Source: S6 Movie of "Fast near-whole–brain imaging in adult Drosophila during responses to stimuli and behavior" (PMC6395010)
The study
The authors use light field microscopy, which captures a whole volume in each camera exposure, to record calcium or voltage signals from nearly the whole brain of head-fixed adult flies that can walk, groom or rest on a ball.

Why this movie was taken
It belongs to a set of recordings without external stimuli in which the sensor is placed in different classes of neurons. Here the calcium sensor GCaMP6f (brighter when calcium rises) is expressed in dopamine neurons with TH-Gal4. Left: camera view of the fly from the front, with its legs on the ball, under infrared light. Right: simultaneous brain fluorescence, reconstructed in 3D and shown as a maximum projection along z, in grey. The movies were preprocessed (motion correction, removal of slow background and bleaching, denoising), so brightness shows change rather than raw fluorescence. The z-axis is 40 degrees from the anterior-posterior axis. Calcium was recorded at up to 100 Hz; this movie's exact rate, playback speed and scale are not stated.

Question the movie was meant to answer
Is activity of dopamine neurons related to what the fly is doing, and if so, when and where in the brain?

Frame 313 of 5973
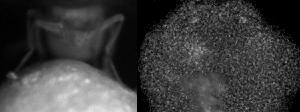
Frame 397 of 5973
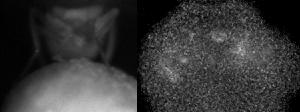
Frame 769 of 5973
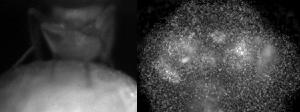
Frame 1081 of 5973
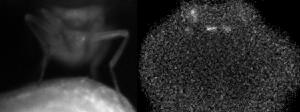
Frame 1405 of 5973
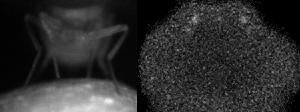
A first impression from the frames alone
The leading central dopamine patch changes hemisphere with ball direction, even within one bout. Seen: one hemisphere's central patch leads at 341, 2749 and 4309, the other's at 397, 3037, 3457, 5283 and 5497. The side switches when the ball's front reverses, including within one bout (about 4681 to 4711). The summary's measurement gave r = -0.72 over 84 movement samples, with the expected side in 49 of 52 clear cases. The background asks only whether activity relates to behaviour, so a signed directional signal in a neuromodulatory population is more than it predicts. Inference: lateralised dopamine could bias premotor circuits on one side, or report side-specific leg feedback. Cell identity, the anatomical side and the causal direction are unknown.

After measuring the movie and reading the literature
Left-right dopamine patches follow the fly's turning
In this one walking fly, a patch of dopamine-neuron fibres on each side of the brain brightens more when the ball is turned one way (25 of 27 walking bouts), a link that the same laboratory has since published.

What could not be tested comes first. There is one usable fly, no manipulation, and only every tenth frame, so cause, feedback against command, and generality are open. The claim also has a measured limit: of seven tracked reversals inside a walking bout, only three show a full change of side, though six move in the expected direction.

Within those limits the observation holds. Dopamine neurons brighten broadly when this fly walks. On top of that, one patch in each hemisphere, beside and below the ring-shaped central structure, brightens more when the front of the ball moves one way. I tracked ball texture and compared its horizontal displacement with the patch difference. Direction and side agree in 25 of 27 bouts, 31 of 33 same-direction runs and 69 of 75 moving intervals. Removing bout means leaves r 0.68 over 16 bouts, p 0.0002, so it is not only a difference between bouts. The window the first reader named, 4681 to 4711, reverses as described. A pixel map shows two confined patches of opposite sign, and brain edges are near zero. Both patches usually rise together; the difference is one of size.

The interpretation is partly supported. The relation survives removal of foreleg posture and motion differences (partial r 0.78, interval 0.66 to 0.88), so a foreleg account is unlikely, though the other legs were not measured. Yaw and sideslip are unresolved. The side relative to the turn is unknown, since the movie appears mirrored relative to Fig 6A.

It repeats in 0 of 3 other movies, but S7 has 32 usable samples at half resolution, S3 has six, and S5 does not show the turn components that the paper itself reports for that line. These are not evidence of absence, nor of repetition.

The source paper ties dopamine activity only to walking and analyses turning in other lines. Yet Fig 6A, stated to be the same data, plots components on opposite sides whose peaks match my two traces by eye. The asymmetry is plotted, but not linked to turning.

The link was published later. The same lead author's 2023 eLife paper says that the dopaminergic components most correlated with turning match PPM2 neurons reaching the lateral accessory lobe and wedge, and that this is lost in forced walking. Some of its data come from the 2019 study, perhaps this fly. Naming my patches as these neurons is inference. What remains is a within-bout detail in one fly. The finding is real, but known.

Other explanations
1. Brain motion or display artefact: about 2%. For: preprocessing is imperfect and mushroom body tips give r -0.33. Against: edges -0.09 and -0.16, two confined patches, brain-edge imbalance adds nothing in regression.
2. Foreleg posture or single-leg swings rather than turning, as sole cause: about 8%. For: leg-posture asymmetry r 0.38, adding about 0.05 R2. Against: partial r 0.78 with leg measures removed. Leg measures are crude, and middle and hind legs were not measured.
3. Optic flow of the ball: about 8%, untested here. The walk signal survives in norpA flies and with covered eyes, but neither tests this turn sign.
4. Light-field spill from a nearby region: about 15%, affects identity only. The source paper says antennal lobe and lateral accessory lobe are hard to separate.
5. Other dopamine types (PPM3, PPM2-VI): about 20%, affects identity only.
Sensory feedback against motor command: undecided. Loss of lateralisation in forced walk (other flies) argues mildly against pure feedback.

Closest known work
PMC10168698 (Aimon et al., eLife 2023; passages opened in checks, figures and video not seen): same lead author and technique, TH-Gal4 flies, ball optic flow split left and right. The dopaminergic components most correlated with turning match PPM2-LW; lateralisation is absent in forced walk. A few datasets come from the 2019 study, so this fly may be among them. Same: hemispheric dopamine difference tied to spontaneous turning. Differs: a within-bout analysis of this recording. 
PMC6395010 (source, opened): turn components in other lines; asymmetric dopamine traces in Fig 6A, not tied to turning. 
PMC4917559 and PMC12778575 (abstracts in search only): lateral accessory lobe as a premotor route; steering descending neurons, not dopamine.
Left as new: only the within-bout graded relation, in one fly.

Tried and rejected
My first draft said that the side swaps within a fraction of a second when turning reverses; counting gave full swaps in 3 of 7 reversals, so that is withdrawn as a general statement. Separating yaw from roll with a sphere fit: ranking flips with the ball centre. Whether brightness leads motion: increments correlate best at lag -1 to 0 samples (0.30, 0.27), too coarse for a claim. Antisymmetric components in S7: turn correlations 0.02 to 0.35. Tracking in S3 and S5 mostly unusable.

